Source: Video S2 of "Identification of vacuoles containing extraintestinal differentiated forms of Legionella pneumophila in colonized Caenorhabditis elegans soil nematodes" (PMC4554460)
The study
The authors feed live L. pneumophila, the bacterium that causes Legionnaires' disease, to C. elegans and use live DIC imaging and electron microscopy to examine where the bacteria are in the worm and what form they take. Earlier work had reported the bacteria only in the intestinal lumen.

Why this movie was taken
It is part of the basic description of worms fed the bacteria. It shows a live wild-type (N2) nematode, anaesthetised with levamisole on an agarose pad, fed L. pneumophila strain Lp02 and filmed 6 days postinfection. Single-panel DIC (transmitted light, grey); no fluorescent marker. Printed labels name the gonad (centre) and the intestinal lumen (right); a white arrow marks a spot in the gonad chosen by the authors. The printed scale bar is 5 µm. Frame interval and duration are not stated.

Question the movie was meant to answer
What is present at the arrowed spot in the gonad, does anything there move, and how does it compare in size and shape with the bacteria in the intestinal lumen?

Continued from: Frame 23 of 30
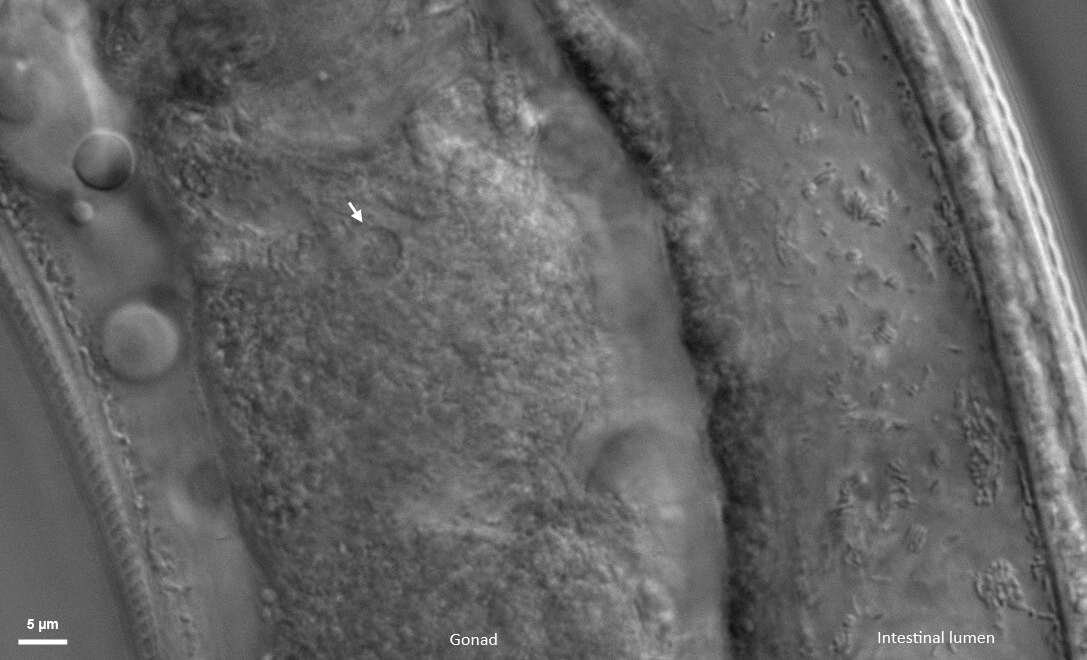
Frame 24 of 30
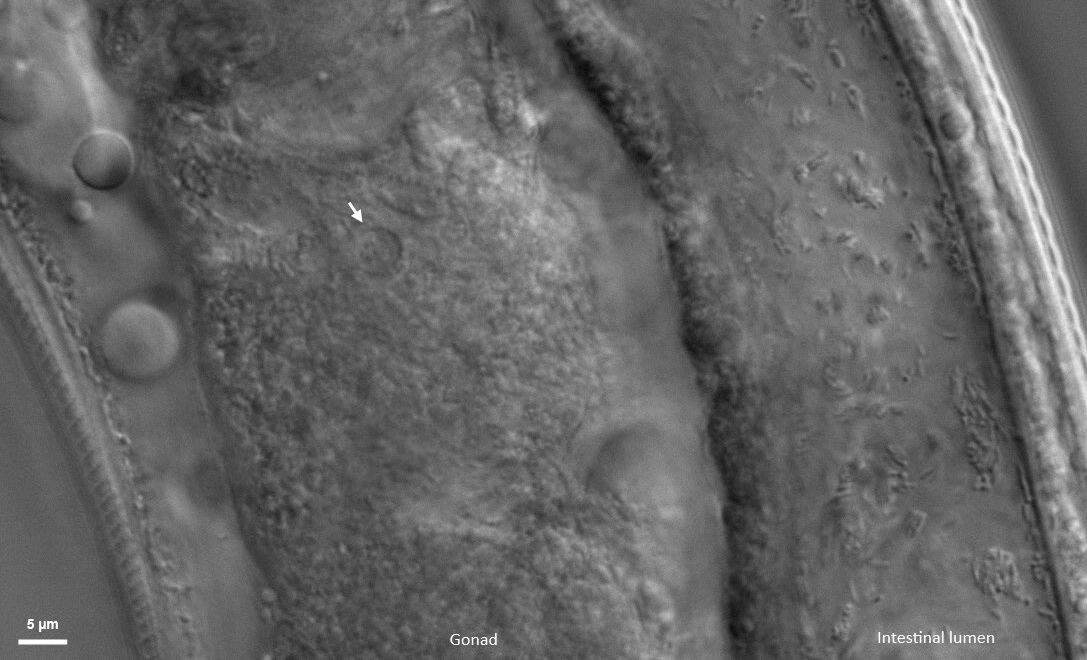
The gut contents swing back in the largest stroke so far. Mid-lumen clusters return by about 1.5–1.9 µm along the gut axis, slightly farther than they had just come, and the large clusters near the outer wall go about 1.3–1.5 µm. The driving pressure difference has therefore reversed, not persisted: the fluid is oscillating in the lumen and carries little along. The large cluster's outline again survives the trip, which fits its members being held together. Bacteria lined against the wall still do not move, although the long cluster has now slid past close by in both directions. That strengthens the case for adhesion, but a very thin slow layer could also explain it. Rods and small clusters continue to tilt as they drift.

The body-cavity spheres move by no more than about 0.1 µm, so the gut fluid is again moving almost alone. The arrowed gonad compartment keeps its place and size. Its contents stir vigorously: the interior changes about four times as much as the surrounding gonad, and the small round bodies take up a new arrangement behind the fixed rim.

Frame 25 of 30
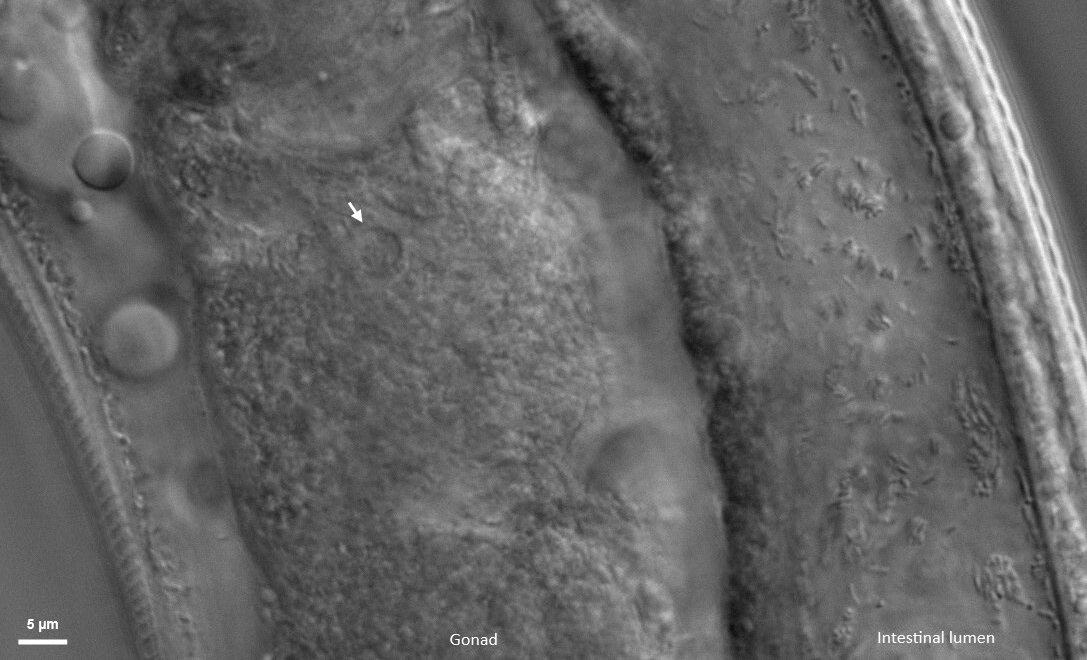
The gut fluid reverses once more, with a weaker stroke. Mid-lumen clusters move back about 0.7–0.8 µm along the gut axis, less than half their previous swing, and the large clusters near the outer wall go about 0.6 µm, while bacteria lined against the wall stay put. Alternating strokes that shrink in this way suggest that the disturbance is settling. The whole profile has slowed, not just one layer, as expected when a viscous fluid loses its push.

Rods keep turning and changing depth as they drift. A blurred mid-lumen group sharpens into a string of small clusters, a compact lower one loses its crisp parallel rods, and a lone rod near it becomes clearer, probably by turning into the focal plane. The large cluster again stays whole.

The body-cavity spheres do not move. The arrowed gonad compartment also keeps its place, size and rim, but the small bodies inside it change position strongly, more than four times the change in the gonad around it. Its contents are thus becoming no quieter as the gut fluid slows, which again separates their motion from the gut's.

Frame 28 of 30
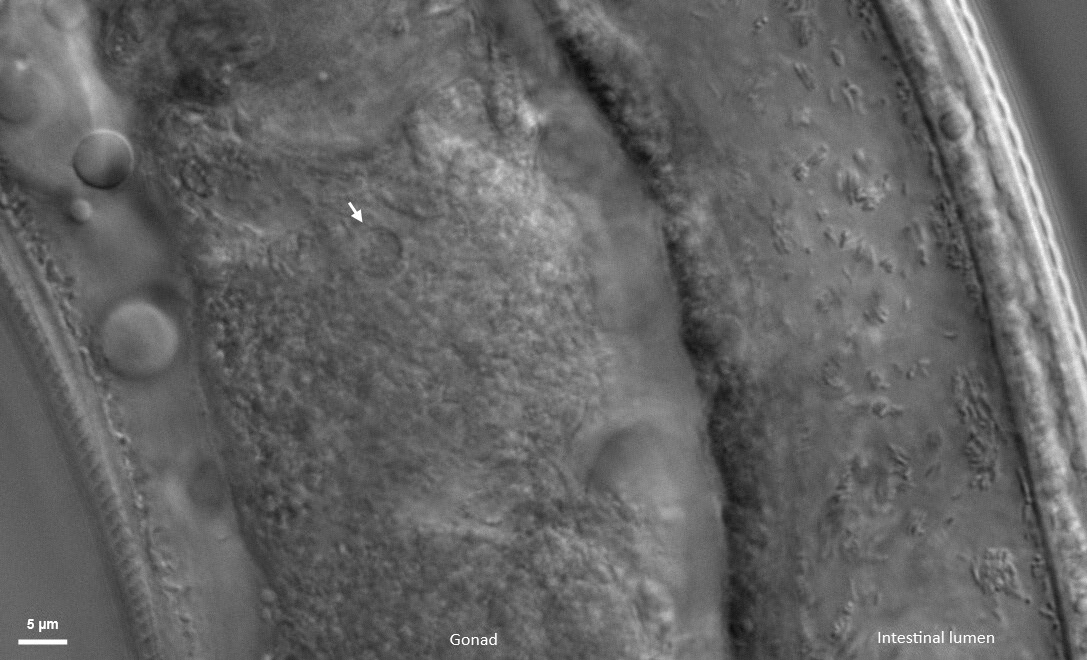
The gut fluid is at rest for most of this interval. Mid-lumen clusters, the large cluster near the outer wall and the lone rod beside it shift by little more than 0.1 µm over two steps, so the pressure differences behind the sloshing have probably dissipated. Only at the end do they shift together along the gut axis, by about 0.6–0.7 µm in mid-lumen and 0.5 µm near the wall, while the intestinal wall and the bacteria lined along it stay put. That looks like another brief displacement of fluid.

During the rest, rods keep turning. Near the upper edge of the large cluster, a single rod gives way to two or three side by side and then mainly a pair, too quickly to read as division; cells are tilting or moving through the focal plane. The large cluster stays whole.

The body-cavity spheres barely move, so the late shift is essentially confined to the gut. In the arrowed gonad compartment, movement does not pause with the gut: the small round bodies keep changing places inside a fixed rim while the neighbouring gonad granules stay still. Motion without any accompanying flow or tissue movement is what loose bacteria or granules in a fluid-filled vacuole would show.

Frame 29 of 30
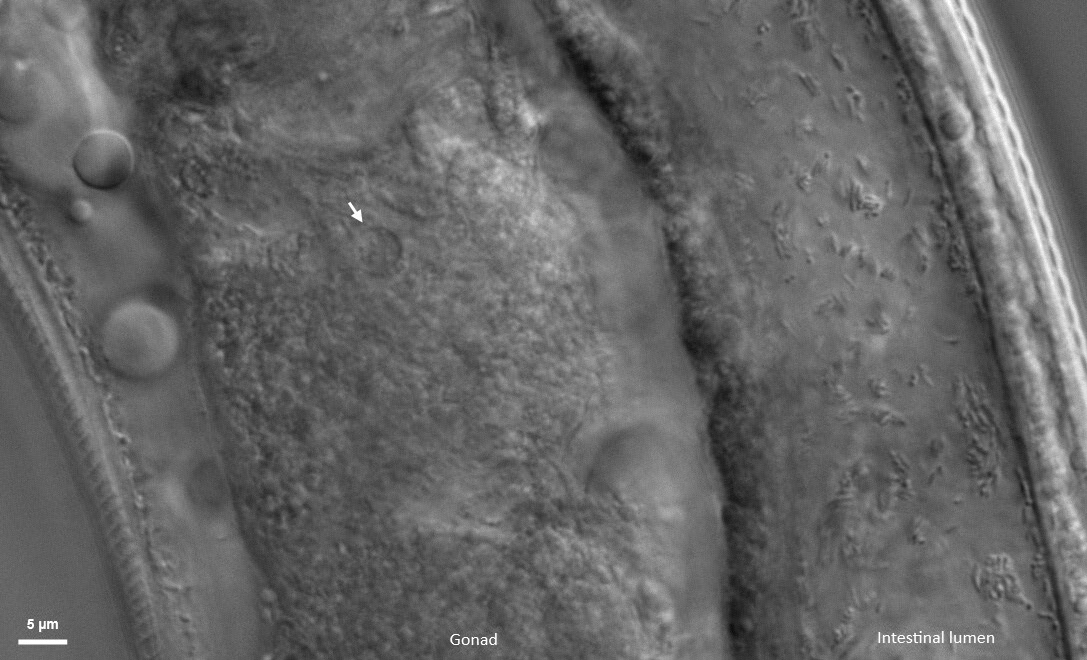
The gut fluid recoils. The luminal contents move back along the gut axis by almost exactly the distance of their last shift, about 0.7–0.85 µm in mid-lumen and 0.6 µm nearer the outer wall, so that displacement was one half of another slosh. The intestinal wall and the bacteria lined along it stay put. The mild shear again fits a small pressure difference pushing viscous fluid to and fro, probably from residual muscle activity or elastic recoil of the tissues.

Rods turn as they are carried: one blurred lower group sharpens into short parallel rods, while a compact mid-lumen clump spreads into a longer oblique strand, probably by turning or loosening rather than gaining cells. The large cluster stays whole.

The body-cavity spheres do not follow. The arrowed gonad compartment also keeps its place and size, while the small bodies inside it continue to rearrange. Several round dots of about half a micrometre can be seen together, and none is as long as the luminal rods.

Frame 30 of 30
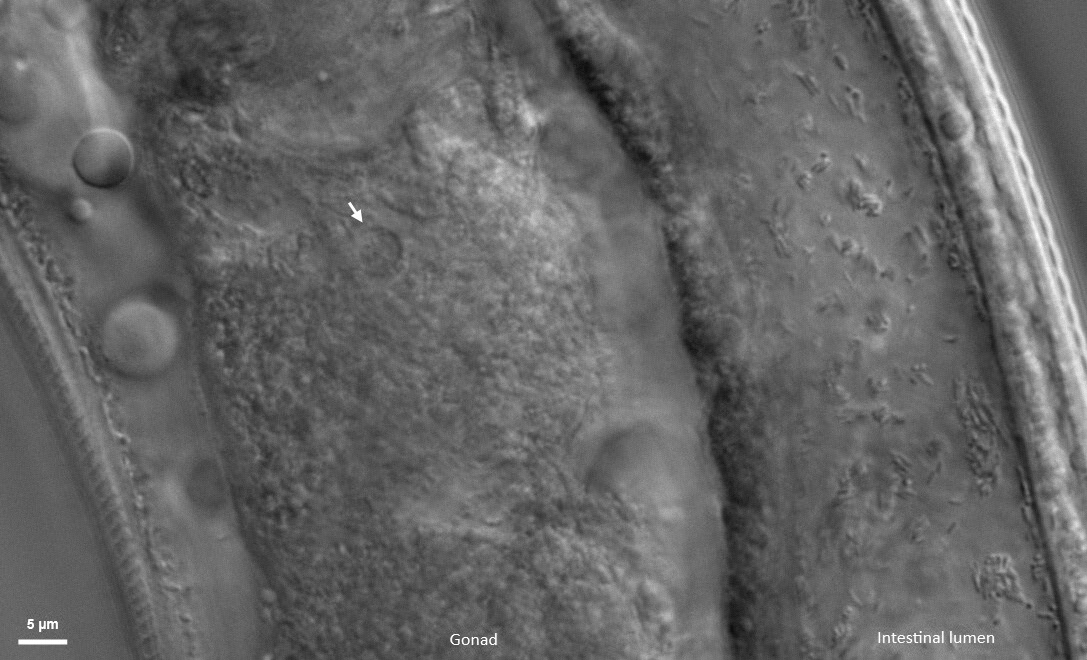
The gut slosh has stopped again. Mid-lumen clusters, the large cluster and the lone rod near the outer wall all stay within about 0.2 µm of where they were. With drift gone, Brownian tumbling shows clearly: two elongated rods beside a compact mid-lumen cluster shrink to short, dot-like profiles without leaving their places, as if turning end-on, while a blurred pair of small groups nearby sharpens into the focal plane. The body-cavity spheres also rest.

The arrowed gonad compartment keeps its place and its rim, about 4 µm across, but its interior changes more in this step than in almost any other, more than four times as much as the gonad around it. Small bodies have moved inside it in every frame so far, whether the gut fluid was moving or not, which establishes mobile contents within a fixed, vacuole-like compartment. Individually the bodies are round or slightly oval, about half a micrometre wide and mostly under 1 µm long, against 1.5–2 µm for luminal rods, so they match coccoid or very short cells better than the rods in the gut. Intracellular Legionella can differentiate into forms other than the rods grown outside cells (PMC4273665). Their identity as Legionella is still an inference from shape and motion; electron microscopy or a bacterial label would be needed.

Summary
A gut epithelium separates swallowed Legionella from the body cavity, and sheath cells enclose the gonad. In this levamisole-treated worm at 6 days postinfection, intact rods fill a wide, probably distended lumen from frame 1, singly and in side-by-side clusters, and tumble in place as Brownian motion would make them. The luminal fluid sloshes along the gut axis. It moves about 1.5 µm one way at frame 9 and returns at 10, rocks by up to half a micrometre through frame 16, is nearly still at 17–18, then swings back and forth at 22, 23, 24 and 25 by up to about 1.9 µm. It rests at 26–27, makes one more out-and-back stroke at 28–29 and stops at 30. Mid-lumen contents move farther than those near the outer wall, as in pressure-driven viscous flow, and bacteria lined along that wall do not move. The net shift over the movie is only about 1.5 µm. Body-cavity spheres slide about half a micrometre at 18 and drift back from 20. In the gonad, a round compartment stays fixed throughout while small bodies move inside it in every frame. Real times are unknown.

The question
The movie answers most of it. The arrow marks a round, thin-rimmed compartment about 4 µm across that does not travel from frame 1 to 30. It contains several small bodies, about five visible at a time, and they do move: at every step its interior changes 2.6 to 5 times as much as the gonad granules around it. Those granules and the rim stay constant, so focus changes cannot explain it, and the motion is unrelated in size to the gut slosh. The bodies are round to slightly oval, about half a micrometre wide and mostly under 1 µm long, whereas luminal bacteria are rods about 1.5–2 µm long. The contents are therefore smaller and more coccoid than the gut bacteria, and no rod-length profile was resolved among them. A nucleus is unlikely to churn this way, so a fluid-filled vacuole is the best reading. A companion movie of gonadal tissue in worms fed GFP-carrying Legionella shows similar vacuoles with small moving bodies, some of them fluorescent according to its caption. That makes a Legionella-containing vacuole the most likely identity here, but this unlabelled movie cannot exclude moving host granules or tell Brownian motion from swimming.

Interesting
First, luminal Legionella are rods while the bodies in the gonad vacuole are coccoid. Legionella has several developmental forms, some produced only inside host cells (PMC4273665), so the bacteria might differentiate after entering gonad tissue; degraded bacteria or host granules could look similar. I am confident of the size difference, unsure of its meaning. A stage-specific reporter, electron microscopy of the same vacuoles and a viability stain would separate these.

Second, gut fluid sloshes in a supposedly paralysed worm, usually with little movement of the body-cavity spheres. Normal defecation includes rhythmic body-wall and enteric muscle contractions about every 45 s, paced by calcium waves in the intestine (PMC9120479), but without a time base the strokes cannot be matched to that cycle. Passive pressure changes or tissue recoil remain possible. I am confident of the reversals, unsure of their cause. Timed imaging with calcium reporters in intestine, enteric and body-wall muscle would test this.

Third, side-by-side luminal clusters survive turning and shear, so their members are probably held together, perhaps by surface adhesion or extracellular matrix; matrix stains, enzyme treatment and adhesion mutants could separate these. The gonad's coarse granules alone do not show damage, because oocyte cytoplasm in the study's E. coli-fed young adult is also granular. The lack of visible oocyte nuclei could reflect infection, age-related gonad masses, already visible in wild-type worms at 8 days of age (PMC3378273), or focal plane. Age-matched controls with germline membrane and chromatin markers would distinguish these.

